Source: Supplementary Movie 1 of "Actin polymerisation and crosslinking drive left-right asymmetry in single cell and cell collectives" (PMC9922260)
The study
The authors confine single human foreskin fibroblasts (HFF) to small adhesive islands, film how the actin cytoskeleton organises itself, and test how actin-associated proteins and actin drugs affect that organisation. They also study cell alignment in confined groups.

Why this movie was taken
It is the reference recording of an untreated control cell. One HFF cell sits on a circular fibronectin-coated island of 1,800 µm². Actin is labelled with LifeAct (yellow) and the nucleus with Hoechst 33342 (magenta). The paper distinguishes radial fibres, actin bundles that start from focal adhesions at the cell edge, and transverse fibres, which run circumferentially. Single panel; live spinning-disc confocal imaging, with z-stacks shown as maximum projections according to the methods. One frame every 20 min for 14 h; the printed clock runs from 0 to 840 min. Clock zero is the start of the recording, not of plating; the methods leave cells at least 2 h before imaging. Scale bar 10 µm.

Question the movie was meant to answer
How are the actin fibres and the nucleus arranged in a control cell on a circular island, and how, if at all, do their arrangement and position change over time?

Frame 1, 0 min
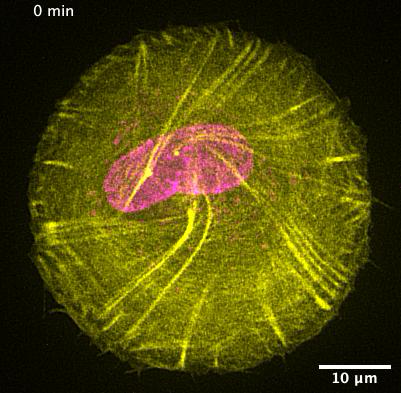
This fibroblast has spread to fill its fibronectin island, about 48 µm across, and its actin is already chiral when recording starts: the outer parts of the radial fibres run nearly straight inward, but their inner parts lean to the right of the centre in every sector of the cell. With no corner or long axis imposed by the island, this one-handed order has to come from the cytoskeleton itself. Radial fibres normally grow inward from focal adhesions, where formins are thought to drive elongation, while myosin II contracts the transverse fibres and carries them centripetally. In other work on such islands, fibroblasts pass from circular to radial to chiral actin, with the tilt usually appearing about 6 h after plating (PMC6432717), so this cell has probably broken symmetry before filming; the recording tests whether it swirls and whether the nucleus follows.

LifeAct shows many bundles rooted around the edge, bright and thick at their outer ends, where adhesions probably anchor them. Many are short, but several reach the central region, and two bend sharply near the nucleus. Distinct circumferential fibres are sparse, though arcs cross the nuclear region. The nucleus lies 5-6 µm off centre and is kidney-shaped, with the bent bundles ending near its concave side. Actin tension may be indenting it, but a maximum projection cannot show whether these fibres pass above or below it.

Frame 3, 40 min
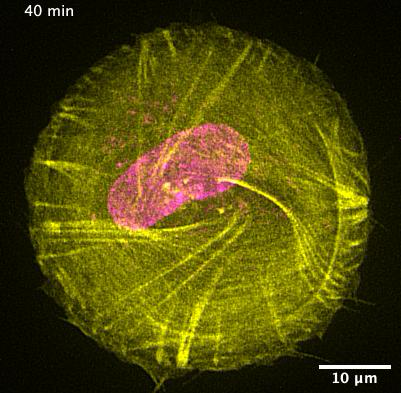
The cell keeps the rightward lean it started with, and its nucleus now turns the same way: the nuclear long axis has rotated roughly 13° anticlockwise in 40 min, in two similar steps, while its centre stays about 5 µm from the island centre. On average the inner radial fibres lean about as much as before, so this is an established tilt turning into visible rotation rather than the tilt first appearing. The inner parts of the two bent bundles swung anticlockwise, and by now these bundles have thinned, straightened and left the nuclear margin. The bundles on the opposite flank curve more steeply and converge on the nucleus. The nuclear indentation has become shallower, consistent with released tension but not proof of it.

A transverse fibre appeared in the last 20 min, arcing about 4 µm inside the edge, with short radial fibres linking it to the margin. Myosin II probably contracts such arcs, while the tilted radial fibres would turn their inward pull into sideways drift. In other work, fibroblasts on islands show the same tilt and rotation, and their nuclei follow it (PMC6432717).

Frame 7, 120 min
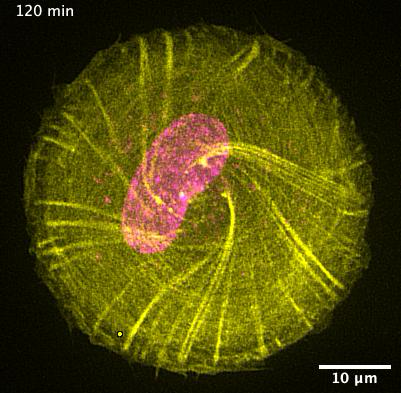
The cell extends and steepens a tilt it already had, and its nucleus turns steadily faster with it: the nuclear axis rotated about 30° more anticlockwise in 80 min, rising from roughly 6° to 9° per 20 min, with little net displacement. The lean of the inner radial fibres grew by several degrees, and the upper-left flank, whose outer fibres had leaned slightly the other way, now leans with the rest. Several outer fibre ends, probably held by adhesions, stayed almost fixed while inner parts were rearranged, so the swirl comes from the interior rather than from the cell edge pivoting on its island.

Radial fibres are now longer, several ending in bright, hooked tips in the central region. Probably formins elongate them from the adhesions while centripetal actomyosin flow bends and sweeps their inner parts. The right-flank arc lengthened and moved inward by 1-2 µm between 40 and 60 min, then faded as fainter pieces lay further inward, as expected of a contracting transverse fibre carried centripetally. Fibres overlapping the nucleus could transmit torque, though drag from the surrounding flow would also fit. The nuclear notch is pronounced again, weakening my earlier suggestion of released tension.

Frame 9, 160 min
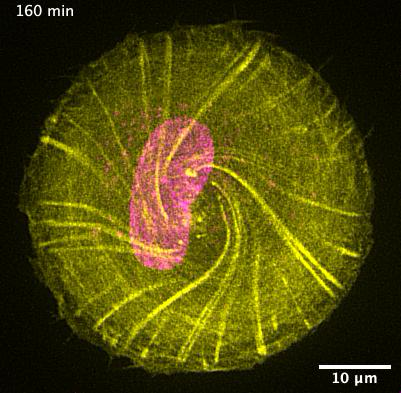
The swirl has tightened and the nucleus is turning with it: the nuclear axis rotated about another 15° anticlockwise in 40 min, close to its earlier rate. The nucleus also shifted 1-2 µm anticlockwise around the island centre, so it is drifting slightly as well as spinning.

The network turns over as it rotates. The fan of fibres that reached the nucleus from the right flank has mostly faded, while the neighbouring bundle on its clockwise side has lengthened and now reaches the same bright actin knot over the nucleus. At the upper edge, a bundle only about 5 µm long now runs some 20 µm and curves across the nucleus, probably through formin-driven elongation, though bundling of existing faint filaments would look similar. Lower bundles bend more sharply around an actin-poor region beside the nuclear notch while their roots stay put, as expected if anchored fibres are swept by a rotating interior. The simultaneous motion fits mechanical coupling, but does not show which fibres drive the nucleus.

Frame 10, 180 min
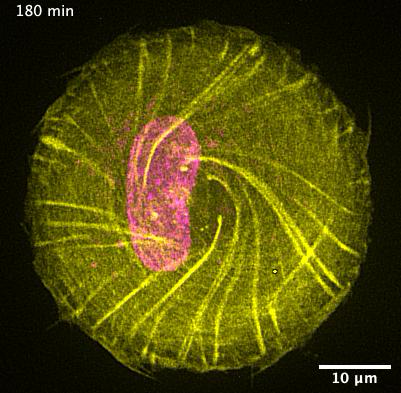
The swirl keeps turning the nucleus while its fibres turn over unevenly, some extending as others lose their inner ends. The nuclear axis rotated roughly another 10° anticlockwise in 20 min and the nucleus sits about 1 µm farther off centre. The bundle crossing it swung the same way, consistent with coupling.

On the right flank, a short stub at the edge now runs about 10 µm inward, and a neighbouring lower fibre nearly reaches the central region. Formin-driven elongation is likely, though the lower fibre may have joined an existing faint filament. Conversely, the bundle that curled around the actin-poor region lost about 3 µm of its inner end, leaving a blunt bright tip; severing, depolymerisation or contraction could explain this.

A transverse fibre has appeared about 6 µm inside the edge, crossing the right-hand radial bundle at a bright spot. This may be a crosslinked junction where myosin-driven tension passes between the fibre systems, but simple overlap in projection would look the same.

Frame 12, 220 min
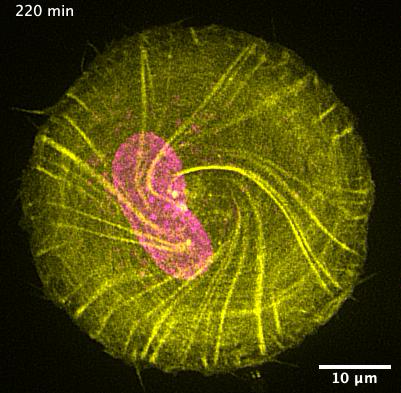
The swirl now turns the nucleus somewhat faster and keeps replacing the fibres around it: the nuclear axis rotated roughly 25° anticlockwise in 40 min, split about evenly between the two halves. The nucleus also moved nearly 2 µm anticlockwise around the island centre.

On the left flank, a thick edge bundle that faded out before the nucleus now crosses much of it, gaining roughly 10 µm while its root stayed put. This fits continued formin-driven growth, though recruitment of faint filaments could contribute. The upper bundle now hooks across the nucleus to the notch, as if its inner part is being swept by the rotating interior. Other bundles regress: the blunt-tipped one first dimmed at its end, then lost its inner stretch, and the neighbouring hook briefly reached the nucleus before fading.

The suspected junction on the right flank vanished within 20 min while the radial bundle persisted, so any crosslink there was short-lived. More fibres now overlie the nucleus as it turns faster, which is compatible with torque transfer but does not establish it.

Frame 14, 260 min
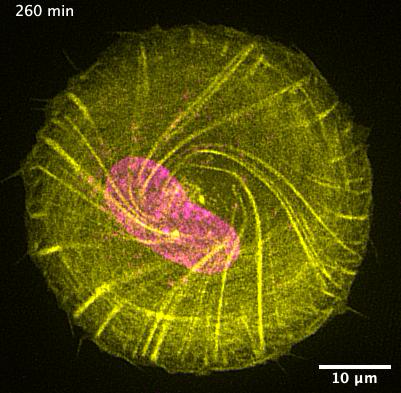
The swirl keeps its pace and handedness while the cell builds and partly loses a large transverse fibre. The nuclear axis turned another 25° or so anticlockwise, split fairly evenly over the 40 min, and the nucleus moved about 2 µm in the same sense around the island centre.

By 240 min a transverse fibre of about 30 µm had formed across several lower radial fibres, 6-7 µm inside the edge, where only a faint piece existed before. Its right part is already gone; the left part remains, perhaps 1 µm further inward, and several radial fibres are brightest between it and the edge. This suggests myosin-driven tension pulling against anchored adhesions. Nuclear rotation did not visibly change with it, so this one arc probably does not set the rate.

Meanwhile a lower-right radial bundle gained roughly 8 µm, curling over the actin-poor region as its root stayed put. A long upper-right fibre sharpened onto the nucleus, while the top bundle lost its inner stretch.

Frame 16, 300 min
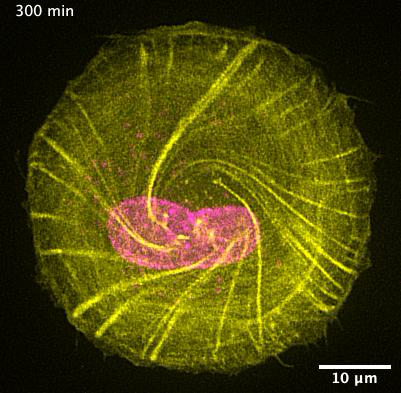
The swirl turns the nucleus faster with the same handedness, now while the large lower arc disassembles. The nuclear axis rotated about 35° more anticlockwise, slightly more in the second 20 min, and the nucleus moved nearly 3 µm around the island centre and slightly outward from it. The arc's remaining part faded first, so the idea that it does not set the rotation rate holds up.

Where it faded, the lower-left edge stub lengthened by roughly 13 µm to reach the nucleus, and its neighbour also grew inward. Formins are likely elongating these anchored fibres, though a faint extension already present suggests that thickening contributes.

The upper pair of strands became one thick bundle, probably by lateral crosslinking, and bends sharply over the nucleus. The long lower fibre lost about 4 µm of its inner end early on; it now curves along the nuclear margin, perhaps pressed by the turning nucleus. A shorter transverse fibre has appeared across the lower-right radial fibres, so arcs keep being replaced.

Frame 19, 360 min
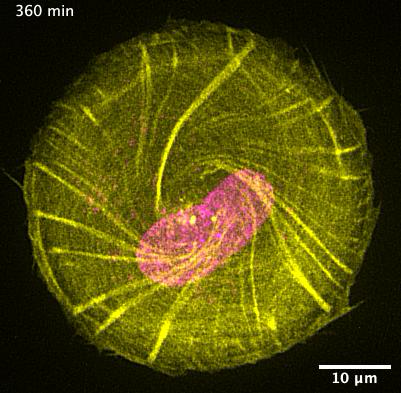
The swirl keeps turning the nucleus while the cell exchanges the fibres overlying it. The nuclear axis rotated almost 40° more anticlockwise over 60 min, with a slower middle step, and the nucleus moved more than 3 µm around the island centre while drawing about 1 µm inward.

On the left flank, a stub about 5 µm long at 300 min had reached the nucleus by 340 min, and it and its neighbours now curve along the nucleus's lower side, consistent with formin-driven growth into a rotating interior. The thick upper bundle stayed hooked over the nucleus until 340 min, then lost that stretch, leaving compact actin spots near the notch; severing or disassembly could explain this. Rotation continued regardless, so this bundle is not its sole driver.

The long lower fibre now overlaps the nucleus, weakening my idea that it was pressed against the nuclear side. By 320 min the lower-right arc had lengthened and lay about 2 µm further inward, as myosin-driven centripetal transport would predict; it had disappeared by 340 min. In the last 20 min, new transverse fibres became distinct near the upper-right and lower-left edges; the first meets radial fibres at bright, possibly crosslinked, crossings.

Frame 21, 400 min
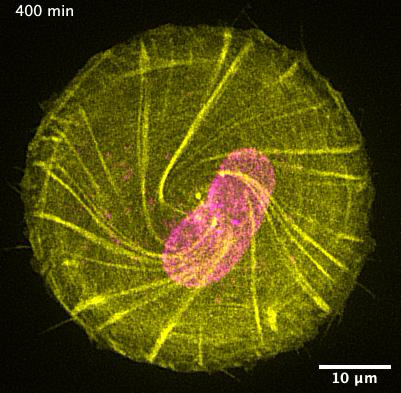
The swirl keeps turning the nucleus while the cell lengthens radial fibres and exchanges transverse ones. The nuclear axis rotated about another 20° anticlockwise, split evenly and perhaps a little slower than before, and the nucleus moved about 2 µm around the island centre.

The new upper-right arc vanished within 20 min, so those bright crossings were also short-lived. The radial fibre there persisted and now runs from the edge to the nucleus. The upper-left radial bundle gained about 10 µm, and a stub beside the thick upper bundle extended by 6-8 µm in the last 20 min. Formin-driven elongation probably contributes, though recruitment of faint filaments could too.

The thick bundle hooked back onto the nucleus, then lost most of that contact; its outer part is straighter but its elbow sharper. Another arc formed at the top by 380 min, then dimmed and flattened 1-2 µm closer to the edge, suggesting relaxation or replacement rather than steady inward contraction.

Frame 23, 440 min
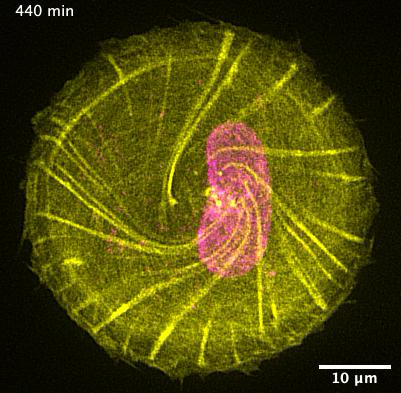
The swirl keeps turning the nucleus anticlockwise while the upper-left actin network changes from radial fibres to a transverse one. The nuclear axis rotated about 25-30°, somewhat faster in the first half, and the nucleus moved roughly 3 µm in the same sense around the island centre, drifting slightly outward.

The long upper-left radial bundle faded by 420 min, briefly leaving a bright spot near its root, then vanished. Only afterwards did a transverse fibre nearly 30 µm long become distinct there. Loss of anchorage could explain the collapse; whether its actin fed the new arc is a guess.

The thick upper bundle briefly curved smoothly back to the nuclear margin, then withdrew by several micrometres to a blunt bright tip, while its neighbouring strand zipped alongside, probably through crosslinking. Rotation continued regardless, so no single contact seems essential. Other fibres now bend strongly over the nucleus, and the upper-right stub has lengthened by about 6 µm, consistent with formin-driven growth.

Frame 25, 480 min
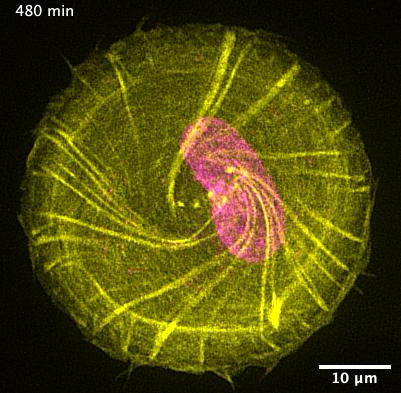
The swirl keeps turning the nucleus while the cell swaps one large transverse fibre for another on the opposite side. The nuclear axis rotated about 30° more anticlockwise, more of it in the first half, and the nucleus moved nearly 2 µm around the island centre.

The upper-left arc was mostly gone by 460 min. In the last 20 min, a new arc of roughly 25-30 µm became distinct along the lower side. It meets two radial bundles where they are thickest, one brighter on its edge side than further in. At its right end, a thin stub rooted about 4 µm inside the edge has thickened into a bright, wedge-shaped bundle. Myosin-driven tension passed to the adhesions would give this pattern, though overlap adds brightness.

The thick upper bundle hooked back to the nuclear notch, then lost that link, leaving actin spots in the gap; severing under tension is possible. Meanwhile the nucleus's upper end swung across the bundle's outer part, so it slides past above or below without being stopped. A lower-left stub lengthened and merged with its neighbour, probably through formin-driven growth and crosslinking.

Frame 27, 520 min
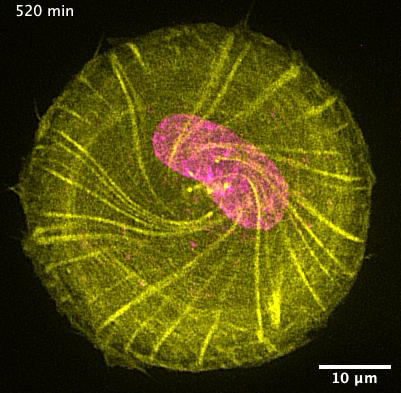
The swirl keeps turning the nucleus anticlockwise as the cell dismantles its lower arc and the thick lower-left radial bundle and extends fibres elsewhere. The nuclear axis rotated about 25°, split fairly evenly, and the nucleus moved about 3 µm around the island centre.

The lower arc vanished within 20 min while another became distinct on the right flank, running from the bright lower-right wedge; this too was gone by 520 min. The wedge stayed bright after both arcs faded, so it does not depend on their overlap. The lower-left radial bundle lost its bright, thick segment but kept its root, while a stub next to it doubled to about 8 µm. Losing the arc's pull could thin a tension-sensitive bundle, though the persistent wedge shows this is not a general rule.

The thick upper bundle first draped along the notch as a thinner strand, then dimmed and lost its hook, leaving actin spots. The upper-left fibre gained roughly 9 µm over both halves, at about 0.2 µm/min, and bends toward the centre, as expected for formin-driven growth into a rotating interior. The left-flank fibres converge more closely and end in a bright tip just short of the nucleus, whose lower end has swung away.

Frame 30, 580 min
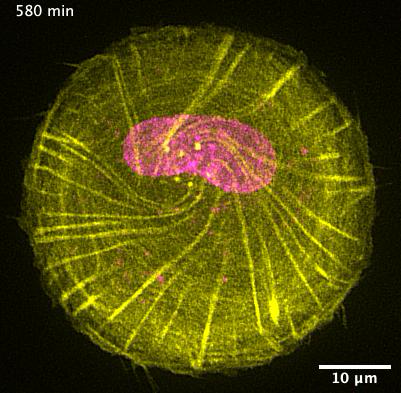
The swirl keeps turning the nucleus anticlockwise, but more slowly: its axis rotated just under 30° in 60 min, with each 20-min step smaller than the last. The nucleus also moved about 4 µm, mostly anticlockwise around the island centre and more than 1 µm outward. Its passage around the centre, about 35°, roughly keeps pace with its spin.

A transverse fibre of about 25-30 µm formed across the lower radial fibres by 560 min and was largely gone by 580, leaving a bright, possibly crosslinked, crossing at lower left. Myosin-rich arcs can evidently assemble and break up here within about 40 min.

The lower radial stub roughly doubled to 14 µm with its root fixed, consistent with formin-driven growth, though recruitment of faint filaments could contribute. The upper-left fibre curled beneath the nucleus by 540 min, then lost that inner stretch as the nucleus moved over it. The bright-tipped left-flank bundle frayed, and the hooks over the nucleus's right half faded during the slowdown. Reduced torque is possible, but the timing alone does not establish it.

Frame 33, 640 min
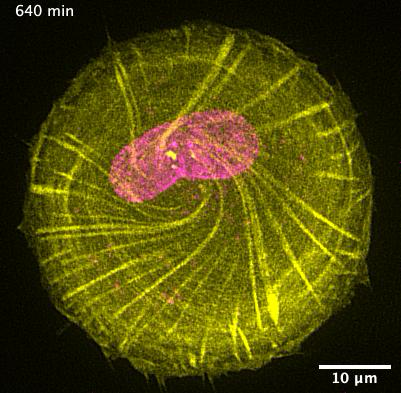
The swirl has picked up slightly after its slow spell, so that slowdown was temporary. The nuclear axis rotated about 25° more anticlockwise, slowest before 600 min and about 10° per 20 min after it, and the nucleus moved about 2.5 µm around the island centre. By 620 min several lower fibres again ran over its right half. Renewed torque transfer would fit, but the recovery could equally have carried the nucleus over them.

The left-flank fibres drew into a tighter bundle that curls beneath the nucleus, probably through crosslinking within the rotating interior. A lower-left stub lengthened by roughly 10 µm, and one on the upper right by about 4 µm, mostly in the last 20 min; formins probably contribute. The bright lower-left crossing disappeared, and the recently grown lower radial fibre shrank to a short stub.

By 640 min, arcs were distinct on the left, top and right flanks, a few micrometres inside the edge, crossing radial fibres. Myosin-driven tension is thus probably spread more widely around the cell.

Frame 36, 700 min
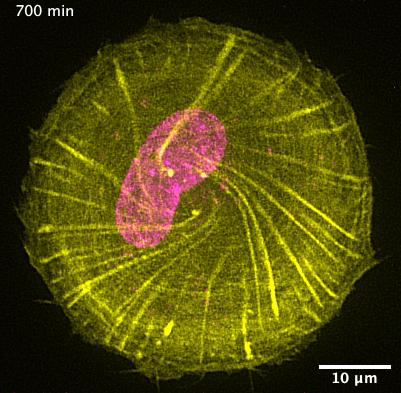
The swirl is now turning the nucleus faster than in the last interval: its axis rotated about 40° anticlockwise in 60 min, somewhat less in the final 20. The nucleus moved nearly 4 µm anticlockwise around the island centre and also inward, partly reversing its earlier outward drift.

The left-flank bundle lost its hook by 660 min, leaving a bright tip, perhaps from contraction or disassembly. The nucleus's lower end then swept across this bundle while the tip stayed nearly in place, so here too the nucleus slides past above or below a fibre. The neighbouring curved bundle lost much of its inner brightness. Fibres hooked over the right half of the nucleus were prominent at 660 min and thinned as rotation eased, compatible with torque transfer but not proof.

A lower radial stub lengthened from about 5 to 15 µm over the hour in fairly equal steps, close to 0.2 µm/min, as formin-driven growth from a fixed root would predict; it dimmed in the last 20 min, so it was not simply thickening. The flank arcs did not persist; the top one was sharpest at 680 min, then faded, so any wider spread of tension was brief.

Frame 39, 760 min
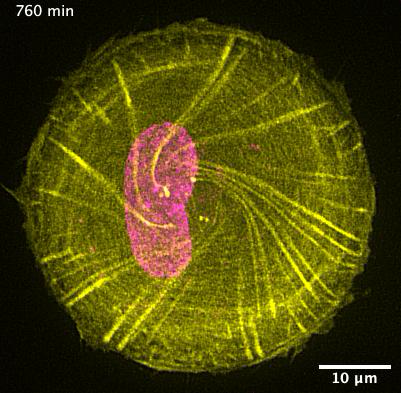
The swirl keeps turning the nucleus anticlockwise, but somewhat more slowly than in the last hour: its axis rotated just over 30°, about half of that between 720 and 740 min and only some 7° in the last 20 min. The nucleus also moved nearly 4 µm anticlockwise around the island centre, with little net change in its distance from it.

The upper-left bundle gained a bright, curved stretch of roughly 10 µm over the nucleus, mostly in the last 20 min. A fainter strand already lay there, so recruitment or thickening probably supplemented formin-driven growth. As this contact strengthened while rotation slowed, more overlying actin does not simply mean faster turning. The upper-right fibre also lengthened to reach the nuclear margin.

The left-flank bundle faded by 740 min, yet its bright tip stayed nearly in place and then dwindled to two spots, suggesting disassembly rather than retraction. The thick wedge at the root of a lower-right bundle, still bright at 740 min, shrank to a thin stub by 760 min, probably as its anchorage weakened. Transverse fibres on several flanks at 740 min weakened on the left, while the top arc sharpened, so myosin-driven tension probably shifted again.

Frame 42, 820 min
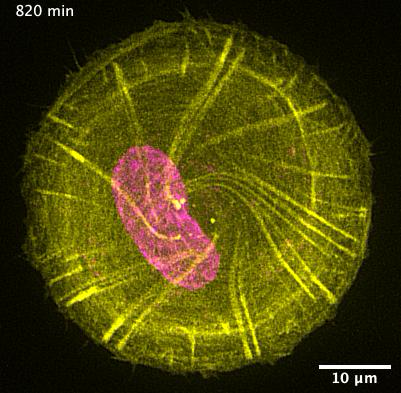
The swirl turns the nucleus unevenly: its axis rotated about 30° more anticlockwise, roughly half of it between 780 and 800 min with slower steps before and after, and the nucleus moved nearly 3 µm around the island centre. It has now turned about 1.3 times since the start, with no reversal seen.

The upper bundle's bright hook over the nucleus dimmed during that fast step and had largely faded by 820 min, so this contact is not needed for turning. Meanwhile the nucleus's lower end swung across a curved lower fibre that was already present beside it, so their overlap comes from nuclear movement rather than fibre growth. The left-flank fibre stays hooked over the nucleus and could still transmit torque.

A long right-flank arc was distinct at 780 min, crossing several radial fibres at bright points, but had faded by 800 min. In the last 20 min another transverse fibre of more than 20 µm sharpened on the upper-right flank, where only fainter pieces lay at 800 min. Myosin-driven bundling of existing filaments is probable. Several short lower-right radial stubs disappeared.

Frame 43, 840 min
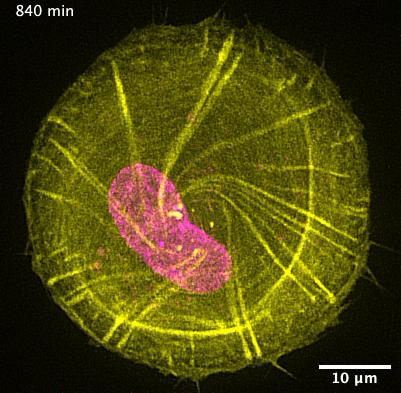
The swirl is still turning the nucleus at the end of the recording: its axis rotated roughly 10-15° more anticlockwise in 20 min, while the nucleus moved about 1.5 µm in the same sense around the island centre. Meanwhile the cell has assembled one of its largest transverse fibres, an arc of about 50 µm along the lower and right flanks. The upper part of the previous right-flank arc faded as its lower end became continuous with a new lower stretch, where only fragments lay before. This suggests myosin-driven bundling of existing filaments rather than wholly new assembly.

The upper bundle's hook reappeared over the nucleus, while the left-flank fibre lost its curved tip and the lower fibre shortened to blunt, bright ends. Rotation again outlasted individual contacts. In this control cell, then, a persistent anticlockwise swirl of tilted radial fibres coexists with rapid fibre turnover, and the nucleus rotates off centre with it at a variable rate, though its mechanical linkage remains unresolved.

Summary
This fibroblast builds radial fibres from edge roots, probably adhesions elongated by formins, and short-lived transverse fibres probably contracted by myosin II. Together they surround a rotating nucleus inside a nearly fixed rim. The actin was already chiral at 0 min: inner parts of the radial fibres leaned rightward as they ran inward, by roughly 35° on average, all round the cell, while outer parts were nearer radial. Fibres lengthened and the inner lean rose to about 40-45° by 160 min. The anticlockwise pattern then persisted to 840 min while individual fibres grew, hooked over the nucleus, broke or faded. The nucleus turned with it, at about 0.3°/min in the first 100 min, rising to 0.7-0.8°/min around 260-320 min, then varying, with a slow spell at 560-600 min. It completed one turn by about 640 min and about 1.3 turns by 840 min. Transverse fibres came and went, often within 20-40 min; one of the largest, about 50 µm long, was present at the end.

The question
The movie answers the question clearly for this cell. The actin is a swirl of rightward-leaning radial fibres from the first frame, crossed by intermittent transverse ones (clear at 40, 240, 440, 560 and 840 min). The recording therefore shows the chiral state strengthening and persisting, not its origin from a symmetric pattern. The nucleus stays about 4-7 µm off centre, spins anticlockwise and circles the island centre in the same sense, seen by comparing 0, 220, 400, 640 and 840 min. No reversal was seen. The movie only partly addresses cause: the motions coincide, but no single fibre contact or arc was needed for rotation, and frames 20 min apart are too sparse to track inner actin flow directly. In other work, fibroblasts without nuclei still swirl, so nuclear rotation is probably a consequence of actin swirling (PMC6432717); an untreated enucleated cell in this study's Supplementary Movie 6 shows the same rightward lean. One cell cannot establish a handedness bias across cells.

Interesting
First, the nucleus keeps its concave side facing the island centre to within about 20° after the first hour, so spin (about 475°) and orbit (about 460°) match over the whole recording, although spin led orbit by up to some 30° around 220 min. A central structure, perhaps the centrosome, may sit in the notch; compact LifeAct spots often lie near it. The geometry is clear, the cause speculative. Label centrosomes, depolymerise microtubules or disrupt LINC complexes.

Second, the upper bundle's root site stays within a few micrometres for 14 h while the nucleus turns more than once, yet fibres do not wind up. Its thick strand was succeeded after 400 min by a neighbour rooted about 3 µm away, so strand replacement, severing, inner-end disassembly or slippage must relieve winding. I am fairly confident of this, but not of which process. Image paxillin and photobleached actin marks every few seconds to minutes.

Third, large transverse fibres assemble and vanish within 20-40 min without consistent changes in rotation. Some shifted 1-2 µm inward in 20 min before fading (40-60 and 300-320 min), as expected of contracting arcs moving centripetally, so some apparent losses may be arcs that moved and dispersed between frames. Rotation was on average faster when the radial fibres leaned more (about 260-320 min) and slower when they leaned less (560-600 min), but this link is loose. Tilt may set how much inward contraction becomes rotation. Confidence is moderate. Image myosin II faster, and ablate arcs while tracking nuclear rotation.

